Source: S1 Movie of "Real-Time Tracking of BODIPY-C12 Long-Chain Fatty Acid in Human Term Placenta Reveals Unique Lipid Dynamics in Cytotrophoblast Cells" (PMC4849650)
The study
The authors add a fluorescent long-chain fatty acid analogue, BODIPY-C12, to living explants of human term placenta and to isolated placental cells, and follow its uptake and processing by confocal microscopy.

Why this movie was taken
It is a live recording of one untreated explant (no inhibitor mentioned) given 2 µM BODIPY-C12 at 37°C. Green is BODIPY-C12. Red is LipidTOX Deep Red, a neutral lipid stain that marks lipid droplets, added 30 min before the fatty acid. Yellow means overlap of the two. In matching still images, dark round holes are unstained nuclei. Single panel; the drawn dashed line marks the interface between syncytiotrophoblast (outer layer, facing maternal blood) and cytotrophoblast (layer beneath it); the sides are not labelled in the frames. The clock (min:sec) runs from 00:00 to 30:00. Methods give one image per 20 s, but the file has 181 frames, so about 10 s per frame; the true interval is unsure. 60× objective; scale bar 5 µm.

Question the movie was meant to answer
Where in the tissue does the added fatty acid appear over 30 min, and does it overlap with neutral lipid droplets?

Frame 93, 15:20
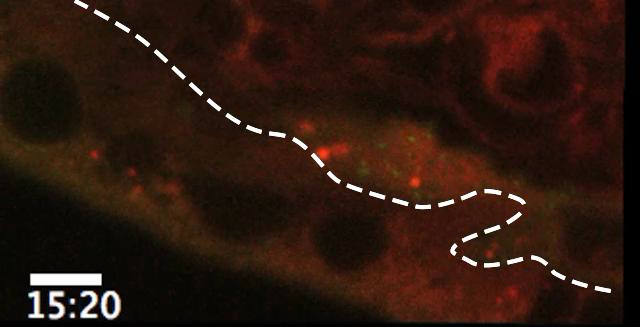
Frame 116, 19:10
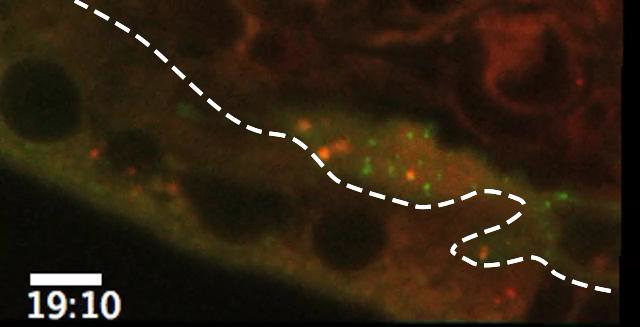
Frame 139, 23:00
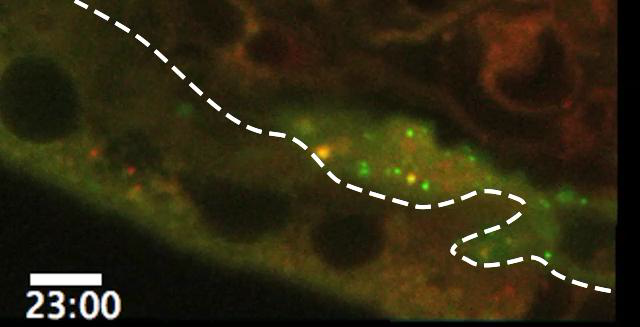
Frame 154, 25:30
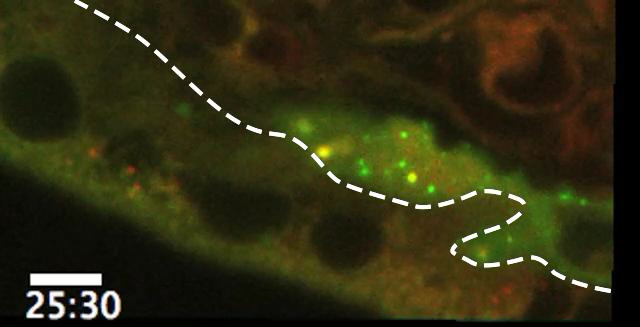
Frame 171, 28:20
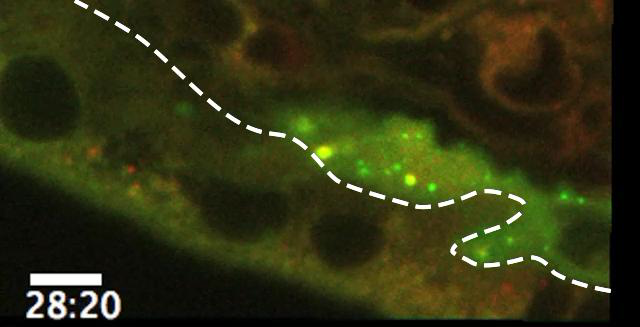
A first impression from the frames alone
LipidTOX-poor fatty acid puncta appear before droplet loading, seem to peak, then lose prominence. Seen: small BODIPY-C12 puncta without visible LipidTOX become recognisable at about 12:20 to 13:10, before the first droplet gains fatty acid (about 13:50) and well before the second (about 16:50). They are numerous and sharp at about 21:20 to 25:40. By 28:10 to 30:00 several, including the group in the middle of the cell, look fainter or fewer, while the loaded droplets and the diffuse signal stay bright or rise. Inference: this order would suit a transit compartment, such as ER esterification sites, nascent droplets, mitochondria or endosomes, that fills early and then empties or matures as stores fill. A rising diffuse background or a slow focal shift could also hide constant puncta.

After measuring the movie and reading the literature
Fatty acid spots fill beside older fat droplets
In one recording of living placenta, an added fluorescent fatty acid gathered in small spots at about the same time as it entered an older fat droplet; three of eight reliably followed spots later dimmed while the other five stayed level or kept filling, so the movie does not show a general "fill first, then empty" compartment.

What cannot be tested here comes first: no organelle marker, z-stack or washout exists for this cell, so the identity of the spots and the cause of their dimming are untested.

Cytotrophoblasts lie under the placenta's outer layer and store incoming fatty acid in lipid droplets. The first reader saw small BODIPY-C12 spots, poor in the droplet stain LipidTOX, that seemed to appear before older droplets load, peak, then fade, and suggested a transit compartment.

The spots exist. Green blobs in the main cell rise from 0 at frame 60 to 7 at frame 90 and 17 at frame 179. Their LipidTOX excess is weak, about 3-18 grey levels for P1-P6 against 74-112 in the two loaded droplets.

The order is not as described. One of eight reliably tracked puncta precedes the first droplet at both thresholds tested; three more follow it within three frames at the lower one. Five of eight precede the second droplet at the low threshold, but only one at the higher. The droplets probably looked late because their strong red hides early green (inference).

The late fade is real for a minority. Three of eight puncta lose 14%, 23% and 35%; two are level, one of them clipped; three rise by 10-77%. Summed granular green does not fall, although peak contrast does. Constant injected spots lose at most 11%, so rising background does not explain the two larger losses. The spot with the largest loss dims suddenly, returns, and later has a neighbour, which suggests motion or splitting. The other two fall gradually, which does not. Wider regions around them show no loss, but empty control regions were biased, so that test decides nothing. Whole-field refocusing is not supported. Whether the loaded droplets keep gaining is unmeasurable: they are saturated.

The best reading is that many puncta are small or new droplets filling beside older ones. Two of eight gain red with green; the paper shows perilipin on BODIPY-C12 droplets of fixed cultured cells and sensitivity to triacsin C. Against it, P1-P5 stay red-poor, which leaves room for the phospholipid sites.

The authors already discuss this pool: "new lipid droplets... within minutes", or phospholipid sites, fate unknown, with a hepatocyte precedent. All six figures and S1 Fig were checked and none gives a per-spot time course. The second movie scans through depth and cannot test kinetics. What is left is three dimming spots in one field, which is too little for a new compartment.

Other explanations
1. Transit compartment (ER esterification sites, endosomes, mitochondria) that fills first and empties into stores, about 8%. For: P4 leads; P1, P2, P4 fall. Against: 1 of 8 leads D1; 5 of 8 do not fall; summed granular signal does not fall. The droplets' matching gain cannot be measured because they are clipped.
2. Phospholipid-rich sites holding BODIPY-C12, about 17%. For: low LipidTOX; offered by the authors, whose TLC shows phospholipid labelling. Against: perilipin on all BODIPY droplets of fixed cultured cells, which does not identify these live spots.
3. True local loss, fusion or lipolysis of individual droplets (P1, P2), about 10%. For: gradual paired fall. Not excluded.
4. Rising diffuse background alone. Explains part of the visual fade (cell median 88 to 127, frames 140-179); injected spots lose at most 11% and on average none, so it could cover much of P1's 14% but not P2 or P4.
5. Whole-field focal drift. Lateral registration shift of about 29 px makes some depth drift plausible, but the structure checks do not show it after frame 150.
6. Photobleaching. Against: other puncta and diffuse green rise in the same frames; diffuse red flat.
Remainder (about 5%): other.

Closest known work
PMC4849650 (source, opened) is the nearest: same puncta in the same movie's cell type, already named as new droplets or phospholipid sites. Left over here: per-spot kinetics in one field (3 of 8 dim). Its reference 30 (hepatocytes, secondary droplet population within minutes of BODIPY-C12) is known only through the source's description; not opened. PMC11546831 (passages opened): BODIPY-C12/C16 uptake in BeWo and cytotrophoblasts at fixed times 5-180 min with droplet counts; no transient puncta in the passages read. PMC6667493 (passages opened): BODIPY-C12 in droplets of U2OS cells; fatty acid analogues in dense non-droplet clusters in fasted yeast; different cells and trigger. Kolahi et al. 2018 in Placenta, on real-time uptake kinetics, seen only as a citation, not found by search, so it could contain such curves.

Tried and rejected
Late fall of loaded droplets D1/D2: rejected, 8-bit clipping. Early green in D1 from frame 40: mostly scales with red (6-7%), treated as crosstalk and subtracted. P6 (0.41) and P7 (0.23) 'falls': rejected as lost or wandering tracks, which is my judgement; counting them would make 5 of 10 falling. First D2 track before frame 90 missed the mobile droplet; redone in red, reliable from about frame 67. Gaussian size fits: too unstable. Wide-region conservation test: run, but empty regions were biased, so not used as proof. Whole-field focus shift: not supported. Dark red halos around puncta: likely chroma compression. S2 as a kinetic replicate: rejected, it scans in depth.

